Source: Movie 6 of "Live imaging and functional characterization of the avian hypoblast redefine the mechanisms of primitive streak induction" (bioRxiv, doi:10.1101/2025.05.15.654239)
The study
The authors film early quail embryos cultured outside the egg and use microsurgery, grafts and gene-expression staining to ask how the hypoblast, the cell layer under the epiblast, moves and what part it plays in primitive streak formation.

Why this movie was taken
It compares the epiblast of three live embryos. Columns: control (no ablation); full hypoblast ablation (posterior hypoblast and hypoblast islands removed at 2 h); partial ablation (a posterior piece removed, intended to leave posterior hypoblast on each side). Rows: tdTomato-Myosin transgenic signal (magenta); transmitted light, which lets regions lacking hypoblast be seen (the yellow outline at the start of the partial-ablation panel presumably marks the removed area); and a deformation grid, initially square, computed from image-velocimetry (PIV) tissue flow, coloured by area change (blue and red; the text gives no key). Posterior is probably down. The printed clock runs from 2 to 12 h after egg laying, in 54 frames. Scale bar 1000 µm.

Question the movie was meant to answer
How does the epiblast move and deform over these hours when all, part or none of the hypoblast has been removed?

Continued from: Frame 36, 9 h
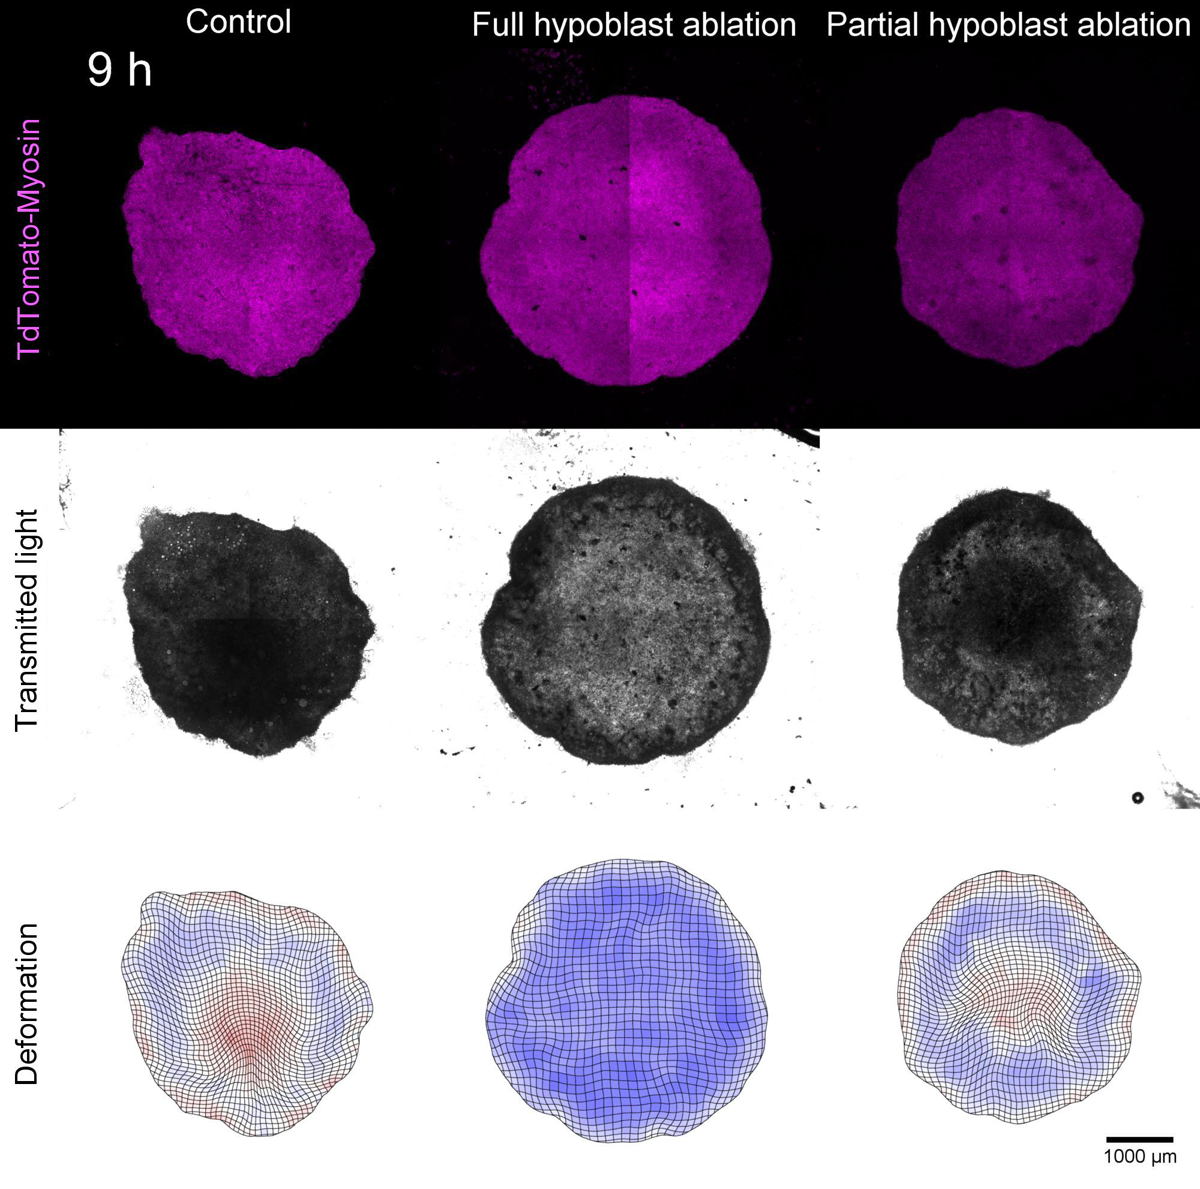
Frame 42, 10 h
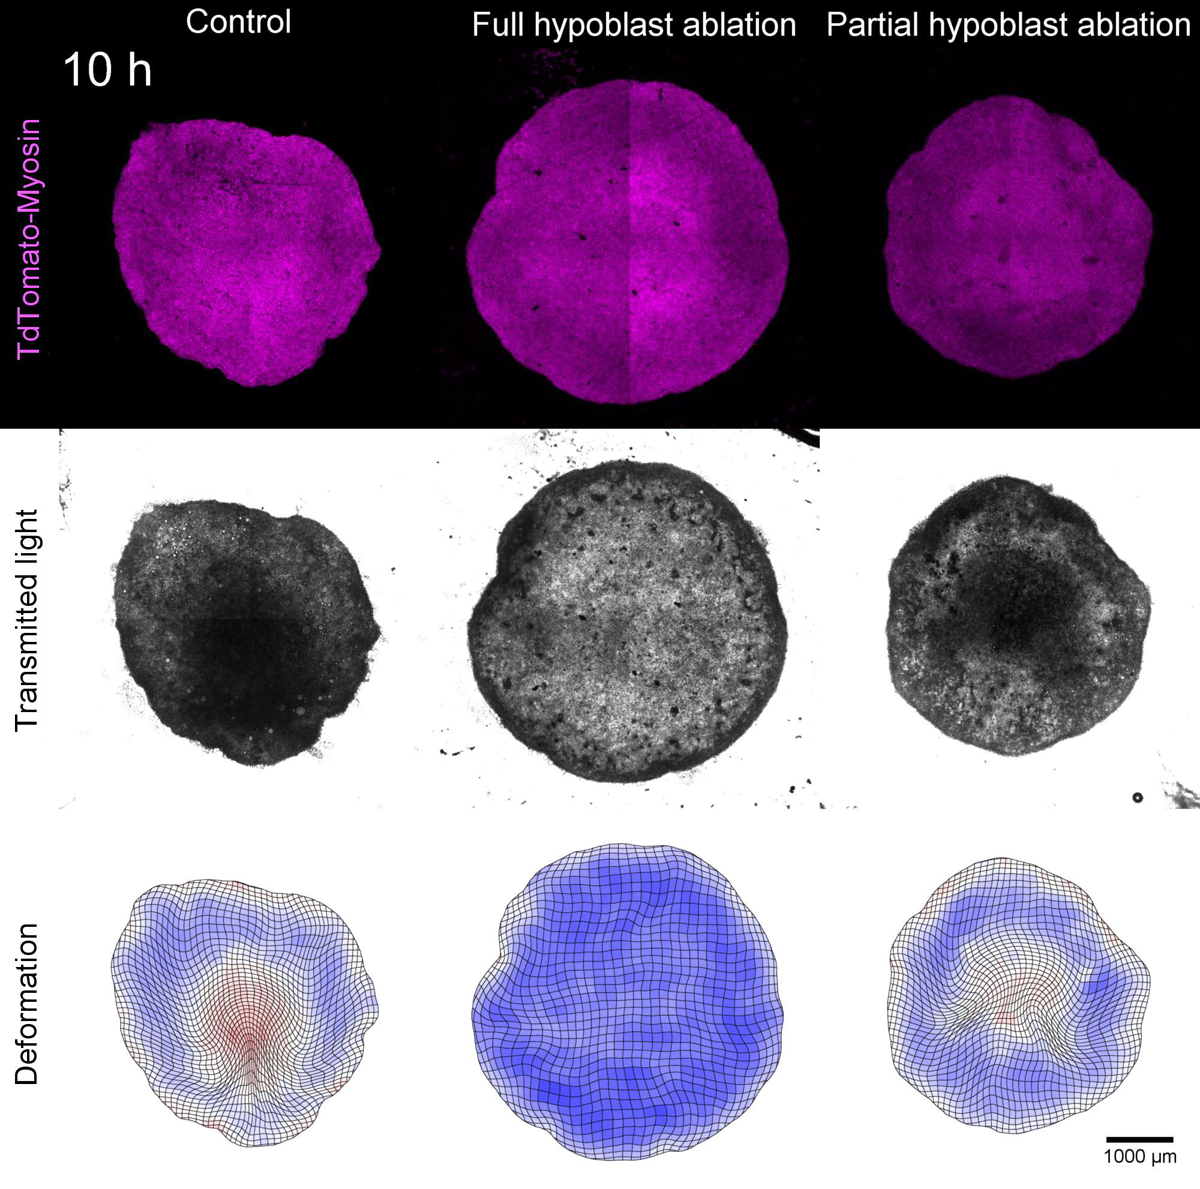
The control epiblast is drawing its posterior tissue into a midline tongue. The two vortices feed it: flank tissue moves posteriorly and the midline streams anteriorly at about 100 µm/h relative to the disc. Tissue that was about 0.75 mm wide at 9 h is now under 0.6 mm wide and has lengthened from 0.4 to over 0.5 mm, as expected if cells intercalate toward the midline to build the streak. The disc still gains about 17% in area, and its anterior paler tissue is probably thinning. No distinct streak is resolved, and tdTomato-Myosin shows no clear local change.

The fully ablated epiblast gains roughly 23%, reaching 4.9 mm, with no net contracting patch. On one lateral flank grid lines crowd and skew beside a darker area, but tissue there still moves outward, so drag at the notched edge is likelier than off-axis convergence.

The partially ablated disc expands by about 18% and its two vortices now match the control's in speed. Its distortion shows two oblique pinches rather than one midline tongue. They lie at the posterior-lateral corners of the originally stripped epiblast; the expanding midline tissue behind them started posterior to that patch. Probably tissue converges toward two sites, perhaps guided by hypoblast left on each side, but the grid alone cannot show streak identity.

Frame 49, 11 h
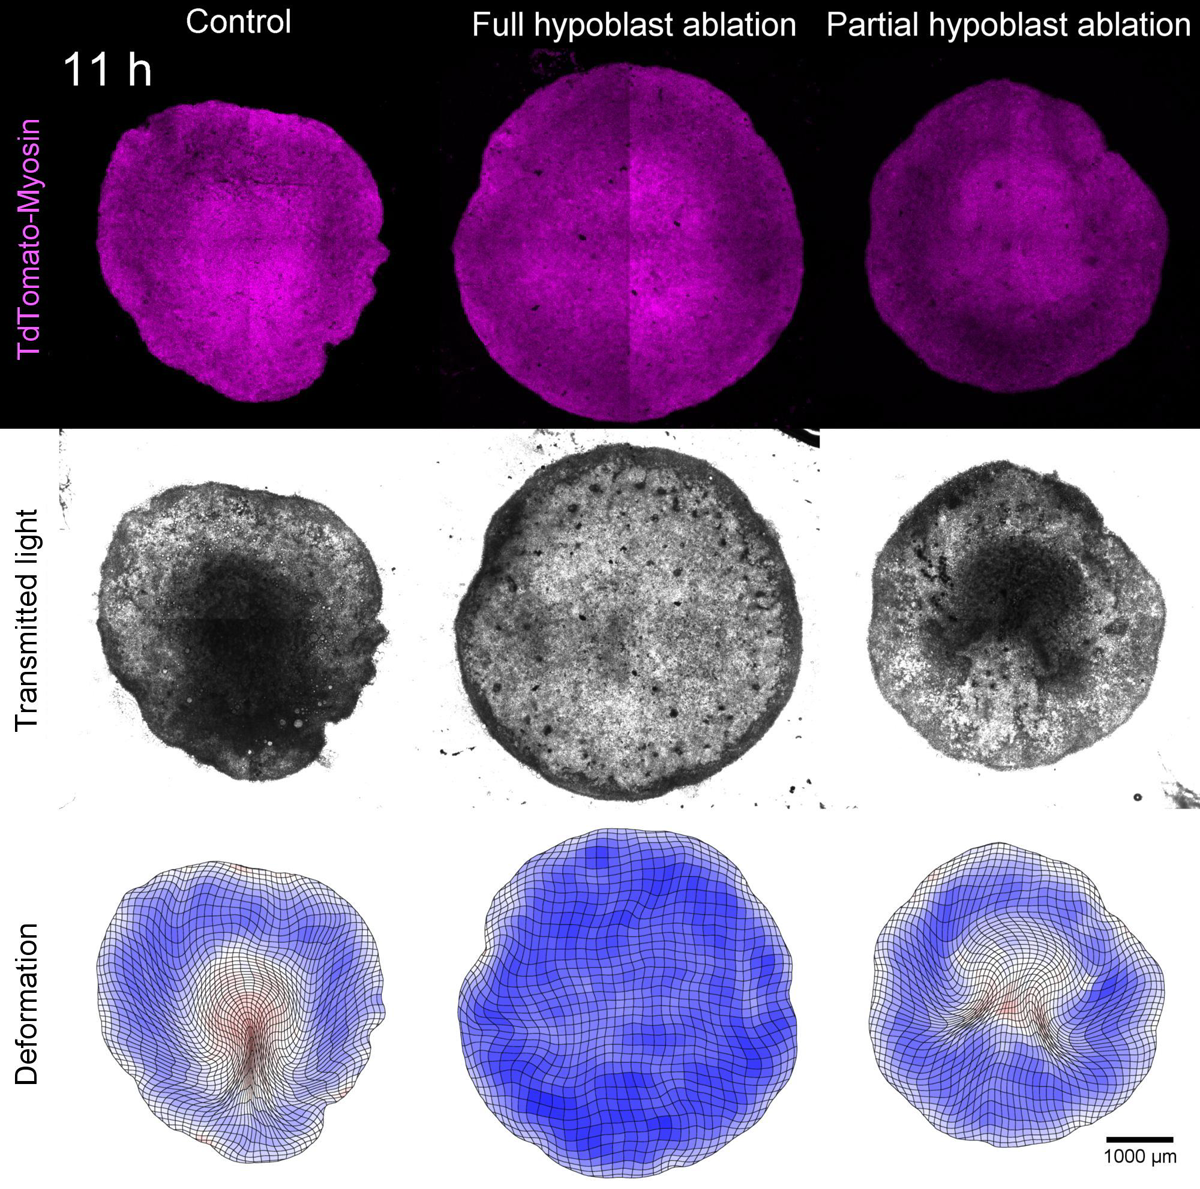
The control epiblast is gathering its converging tissue into one narrow midline axis, probably the forming primitive streak. The tissue in this strip is now about 0.8 mm long and 0.4 mm wide, against 0.5 by 0.6 mm an hour and a half earlier, as expected from cell intercalation, while both vortices keep feeding it. Around it, the anterior and lateral tissue expands and pales, sharpening the border of the dense centre; the disc gains roughly 23% in area.

The partially ablated epiblast, spreading by a similar amount and circulating as fast, deepens its two oblique pinches. Two dark arms now extend posteriorly from its dense centre and match them. The epiblast that first overlay the removed patch has not expanded: it has been drawn forward between the pinches as a narrowing, lengthening midline column, mostly within the dense centre, while the pale expanding midline is tissue that began behind it. This strengthens the two-site reading: tissue is probably thickening or gathering beside the removed patch, though the arms could include remaining hypoblast.

The fully ablated epiblast gains about 20%, reaching 5.4 mm, still by purely radial motion. Its flank distortion has not grown into an elongated pinch, favouring edge drag over off-axis convergence. tdTomato-Myosin is relatively brighter centrally in the control and partially ablated embryos, which thicker tissue could explain.

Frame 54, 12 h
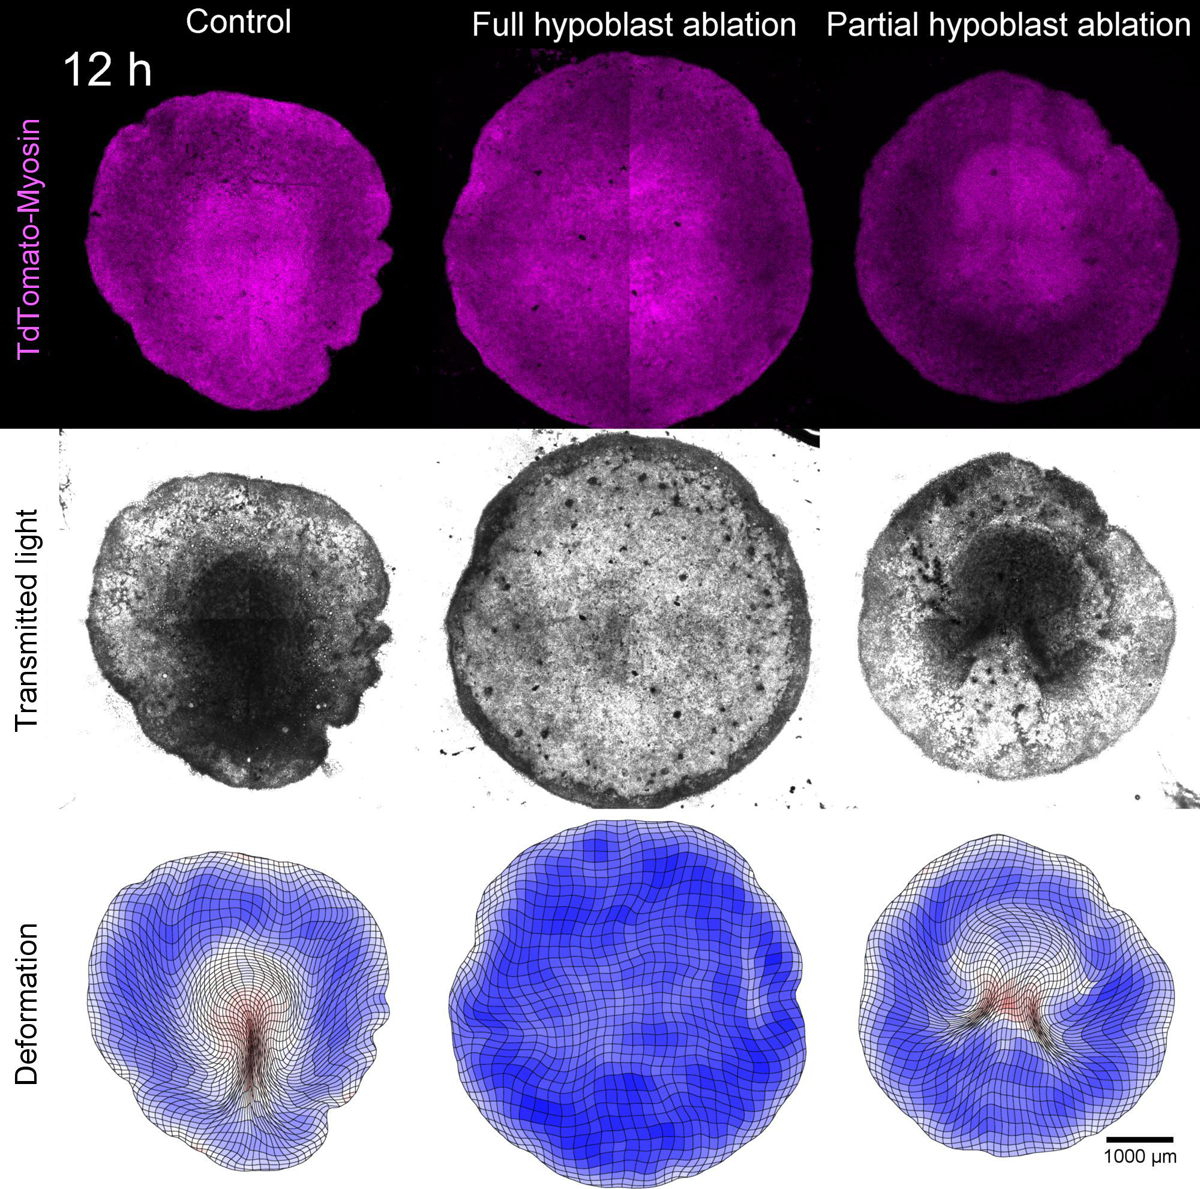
The control epiblast ends the movie with one midline convergence axis, probably its primitive streak. The strip narrows to about 0.3 mm and lengthens to nearly 1 mm while the surrounding tissue expands, as expected if intercalation continues; the paired flows slow somewhat and the disc gains about 11% in area.

The partially ablated epiblast tightens its two oblique pinches, and their dark arms sharpen. Their tissue comes mostly from just beside the posterior-lateral corners of the removed patch. The epiblast that lay over the patch forms a midline column between them, a little smaller than at the start; the pale expanding midline farther back began behind the patch, so its brightness cannot show whether neighbouring hypoblast refilled the gap. This fits two streak-like domains, though gene expression would be needed to confirm their identity.

The fully ablated epiblast reaches about 5.7 mm, still spreading radially without vortices or an elongated convergence site. Convergence is thus sharpest in epiblast that started beside remaining hypoblast. That argues against hypoblast acting here only as an inhibitor and suggests local signalling or mechanical support, but surgical damage to posterior epiblast could also contribute. With one embryo per condition and no distinct tdTomato-Myosin enrichment along the pinches, the mechanism remains open.

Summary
In the early quail embryo, the epiblast converges to build the primitive streak while its rim spreads outward, above a hypoblast that also signals to it. At 2 h, all three discs were pre-streak. By the 4 h label, the control was contracting mildly along its rim and posterior margin, while the fully ablated epiblast was already expanding. At 6–7 h, control contraction gathered in a posterior-central patch and circulation began. From 7–9 h, two mirror-image vortices swept the flanks posteriorly and the midline anteriorly, at roughly 60–100 µm/h relative to the disc, and by 11–12 h tissue behind the patch formed one narrow midline strip, probably the streak. The partially ablated epiblast first compacted across a transverse central band, then developed comparable vortices, but by 10–12 h formed two oblique pinches matched by dark arms. The fully ablated epiblast only spread radially, from about 3.1 to 5.7 mm, without vortices or an elongated convergence site. Local hypoblast therefore appears to support convergence, by signalling, mechanics or both.

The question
With hypoblast intact, the epiblast contracts posteriorly, circulates in two vortices, then converges and extends along one midline axis. Without it, the epiblast spreads nearly isotropically and forms no axis. With a posterior piece missing, circulation survives but convergence splits into two sites at the posterior-lateral corners of the gap. The epiblast over the gap does not expand: it narrows from about 1.3 to 1.0 mm and lengthens from 0.9 to 1.3 mm between the pinches. The pale, expanding midline behind it began posterior to the gap. The 7, 10 and 12 h grids show this, and the 12 h transmitted-light panels support the arms. The movie answers clearly how these three epiblasts deform, but only partly what the hypoblast does. There is one embryo per condition and no sham surgery, the fully ablated disc started small, surgery may have injured the epiblast, and streak identity was not tested. The result contrasts with earlier reports that hypoblast removal yields multiple streaks (PMC7511600).

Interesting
1. The fully ablated disc grows about 3.4-fold in area, against roughly 2-fold after partial ablation and 1.7-fold in the control. Its growth speeds up after about 5 h, once its creases have gone. Hypoblast-dependent contraction may restrain spreading, though recovery from surgery could contribute. Confidence is low to moderate. Test with size-matched shams, hypoblast replacement and tension measurements.

2. Compaction precedes elongation: tissue of the future control strip narrows by about a fifth by the 7 h label with no lengthening, then goes from about 0.95 by 0.3 mm to 0.3 by almost 1 mm at 12 h. Early area loss, perhaps through apical constriction or ingression, may be separable from later intercalation. The sequence is fairly certain in this embryo; the mechanism is a guess. Test by tracking cell areas, ingression and neighbour exchanges.

3. At 12 h, tdTomato-Myosin is brighter across the control and partially ablated centres, broadly where expansion is least, but not distinctly along the pinches. Signal may therefore follow tissue thickness or density, while convergence depends on junctional myosin unresolved here. Confidence is low, as tiling is uneven. Test with high-resolution phospho-myosin imaging and a membrane reference.

